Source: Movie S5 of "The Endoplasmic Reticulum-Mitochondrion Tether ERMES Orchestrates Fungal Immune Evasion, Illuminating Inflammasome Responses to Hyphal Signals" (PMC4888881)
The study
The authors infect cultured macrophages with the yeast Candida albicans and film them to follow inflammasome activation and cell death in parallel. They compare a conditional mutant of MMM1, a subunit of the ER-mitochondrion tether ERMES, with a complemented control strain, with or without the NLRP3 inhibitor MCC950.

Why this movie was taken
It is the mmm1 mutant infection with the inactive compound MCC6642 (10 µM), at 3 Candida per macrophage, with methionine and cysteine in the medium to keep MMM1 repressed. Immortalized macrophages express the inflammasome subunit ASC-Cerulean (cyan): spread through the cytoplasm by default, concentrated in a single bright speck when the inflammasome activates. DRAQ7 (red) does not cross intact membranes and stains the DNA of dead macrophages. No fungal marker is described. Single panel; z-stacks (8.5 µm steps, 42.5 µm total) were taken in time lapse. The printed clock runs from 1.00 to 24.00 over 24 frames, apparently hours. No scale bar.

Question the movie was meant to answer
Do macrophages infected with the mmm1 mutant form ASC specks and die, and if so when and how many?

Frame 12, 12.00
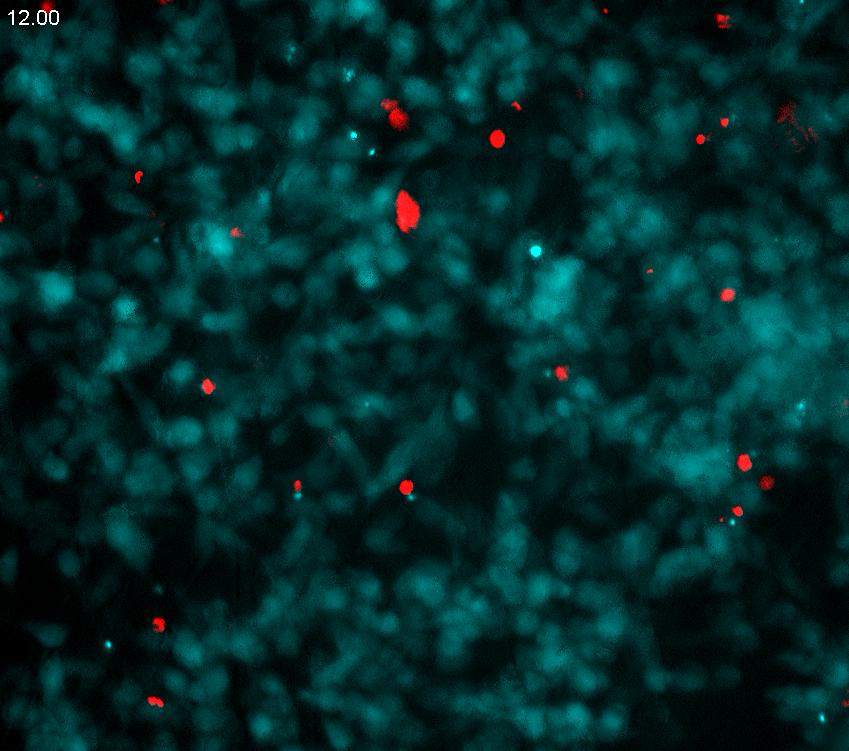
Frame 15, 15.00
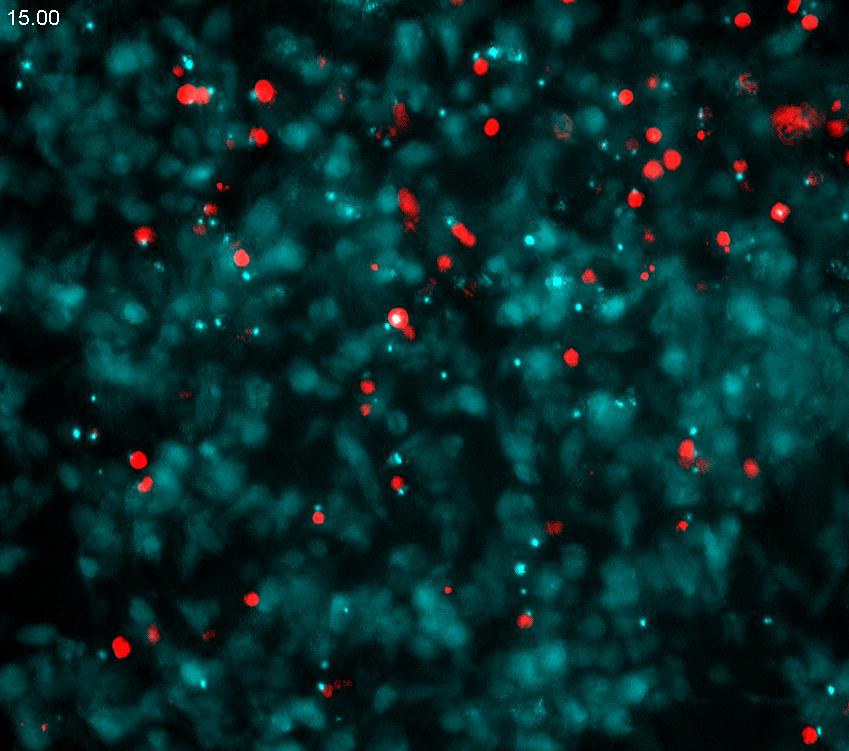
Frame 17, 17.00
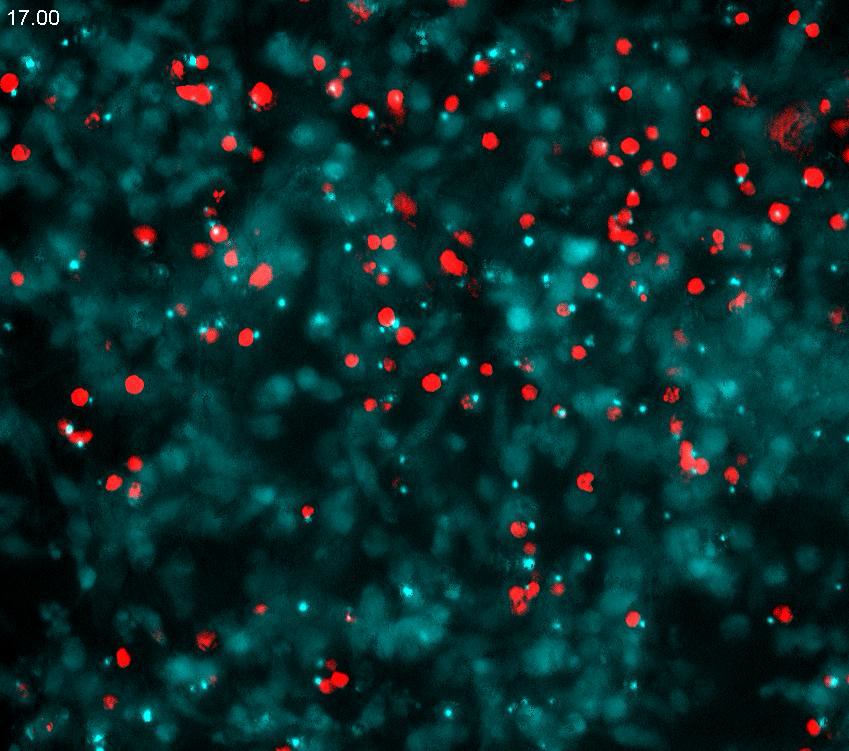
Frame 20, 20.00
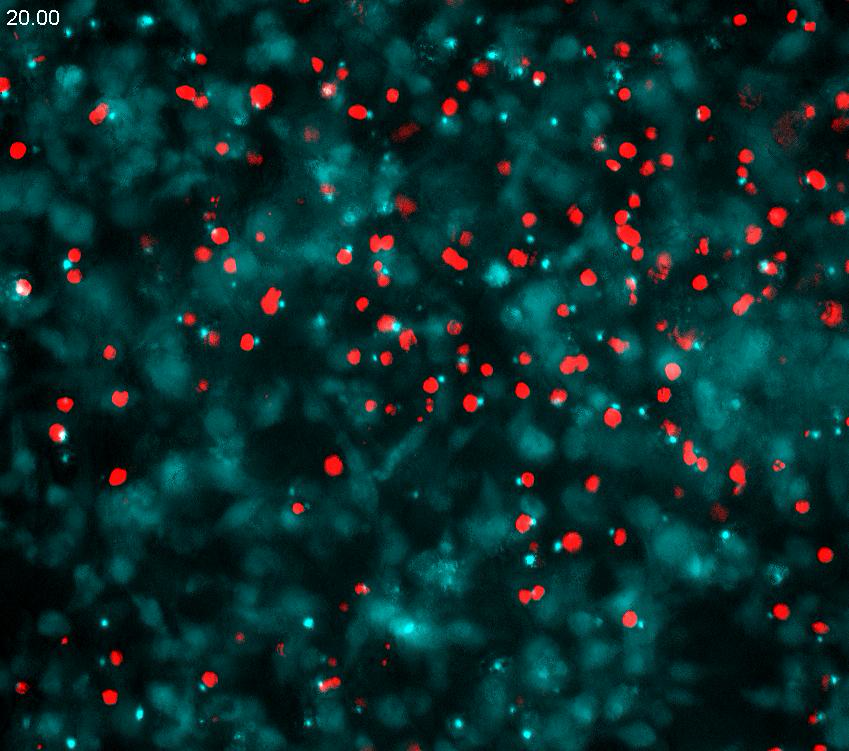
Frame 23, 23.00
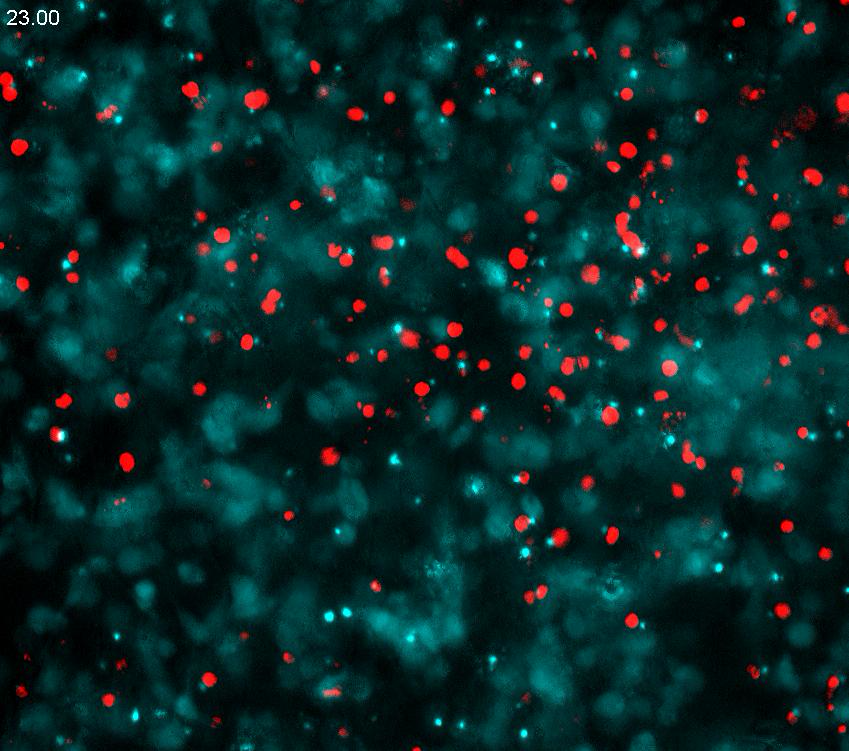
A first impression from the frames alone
Newly assembled specks and dead nuclei line up in rows, as if following unseen filaments. Seen: at 14.00 several specks appear within one hour in a short oblique row in the upper-left crowded region, and dead nuclei join the same line by 16.00 to 17.00. In the lower centre a narrow column of specks at 14.00 to 16.00 gains stacked DRAQ7 nuclei by 17.00 and remains in place. Inference: activation may be local to hyphae threading several macrophages, or may pass between touching neighbours through released ASC. Either would place a local trigger inside the apparently global wave. Chance alignment in a crowded field is possible.

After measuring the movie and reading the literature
Early specks cluster; rows are not established
In one movie, the first macrophages to switch on their inflammasomes in a late wave sit closer together than chance predicts for about two hours, but an arrangement in rows, hidden fungal filaments and spread between neighbours were not demonstrated.

Macrophages carrying a slow-growing Candida mutant stay quiet for about half a day and then activate inflammasomes in a wave. The first reader saw new specks and dead nuclei in two rows and suspected hidden hyphae or neighbour-to-neighbour spread. Neither cause can be tested directly: this movie shows no fungus, and there is no second movie of the same condition.

One of the two rows is clear. In the lower centre no specks lie in the column at 13.00, three appear at 14.00, others join by 16.00, and five dead nuclei stand in or near it at 17.00. The upper-left row is doubtful: one of its four specks was already there, the new ones are closer than neighbouring cells, and its nuclei end as a patch.

Specks alone are not aligned beyond chance. In none of four frames does the straightness of triples exceed redrawn cells, nor the number of rows exceed a null with similar clumping. The test finds five planted rows about nine times in ten but a single one rarely. Pooling specks with nuclei gives a result against this reading: at 17.00, 65 strips against 34 expected (p=0.02). It shrinks and then disappears as specks and nuclei of one cell are merged more widely. Alignment is therefore not established, and a single true row, such as the column, is not excluded.

Clumping is better supported but brief. With one point per cell, near-neighbour pairs exceed chance at 14.00 (23 against 11.4) and 15.00 (32 against 22.1), but not at 16.00, 17.00 or 20.00. Three frames of the control-strain movie show none, but thinning shows a signal of this size would be found there only 25-42% of the time; the inhibitor movie has too few specks.

Contagion is not supported. Neighbouring specks appear at no more similar times than shuffled ones. Neighbouring deaths do in the primary test, but much of that is at sub-cell distance and is lost with the strictest detection. Hourly frames cannot exclude fast spread.

A shared local trigger remains inference. Mutant hyphae do form patchy thickets in the brightfield movie of another macrophage type.

The paper plots population percentages and discusses heterogeneity and a threshold; I found no spatial analysis. The nearest other paper, on starvation-driven activation by Candida, gave time courses in the passages read. The unpublished brightfield stacks would show whether the column follows a filament.

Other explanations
1. A hypha threading several macrophages, about 20% for at least the column. For: the column is real and persistent; hyphae crossing several cells are visible in S2; frame-17 pooled strips nominally exceed the matched null. Against: no fungus visible; speck-only alignment null; S2 hyphae are tangled. Not testable without the brightfield channel.
2. Contagion by released ASC or dying neighbours, about 10%. For: ASC seeding is established; nuclear onsets 16-40 px apart fall within 1 h in 64 pairs vs 47.2 (p=0.001). Against: speck onsets, the step it predicts, do not (50 vs 50.1, p=0.55; variants p=0.11-0.39); the nuclear signal is lost with the strictest nuclear detection (10 vs 9.6, p=0.52, only 60 nuclei), and much of it is below a cell spacing. Hourly frames cannot exclude fast spread.
3. Sister, fused or multinucleate macrophages. Hyphae spanning both daughter cells are reported. Would give close pairs, not rows of 4-5. Untested.
4. Artefact. Drift is excluded as a cause of the column; split aggregates are plausible in the oblique row, and split specks contribute to the clumping, since it fades at 16.00 under the 20 px rule.
5. Density alone. Cell maps and kernels varied without removing the 14-16 signal, but all maps undercount piled cells.

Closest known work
PMC7433900 (opened, passages only) is nearest: same type of ASC-Cerulean imaging with Candida; activation when fungal load starves macrophages of glucose. Passages read give time courses, not spatial arrangement. PMC4888881 (source, opened): same wave, no spatial analysis found. PMC9174887 (opened, passages): released specks seed specks in other cells; not Candida. PMC6189146 (opened, passages): hyphal piercing and candidalysin; no rows. PMC3430961 (opened, passages): hyphae spanning daughter macrophages; no specks. PMC5897098, PMC8053999: abstract openings only. Left as new: only a brief excess of near-neighbour specks at the start of the delayed wave, in one movie.

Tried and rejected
Permissive speck detector (37-47 false specks early) replaced. Straight-triple fraction found weak; strip counts with planted rows added. My earlier statement that clumping runs through 16.00 and that widespread alignment is excluded was narrowed after checks: clumping survives one-point-per-cell filtering only at 14 and 15, and pooled strips at 17.00 exceed the matched null until strict merging. Contagion timing: null for specks, detection-dependent for nuclei. Nuclear clustering is also present in S3 and S6 at p about 0.045, so it is not specific. Some 48 timing tests in a check make p near 0.01-0.05 uninformative.

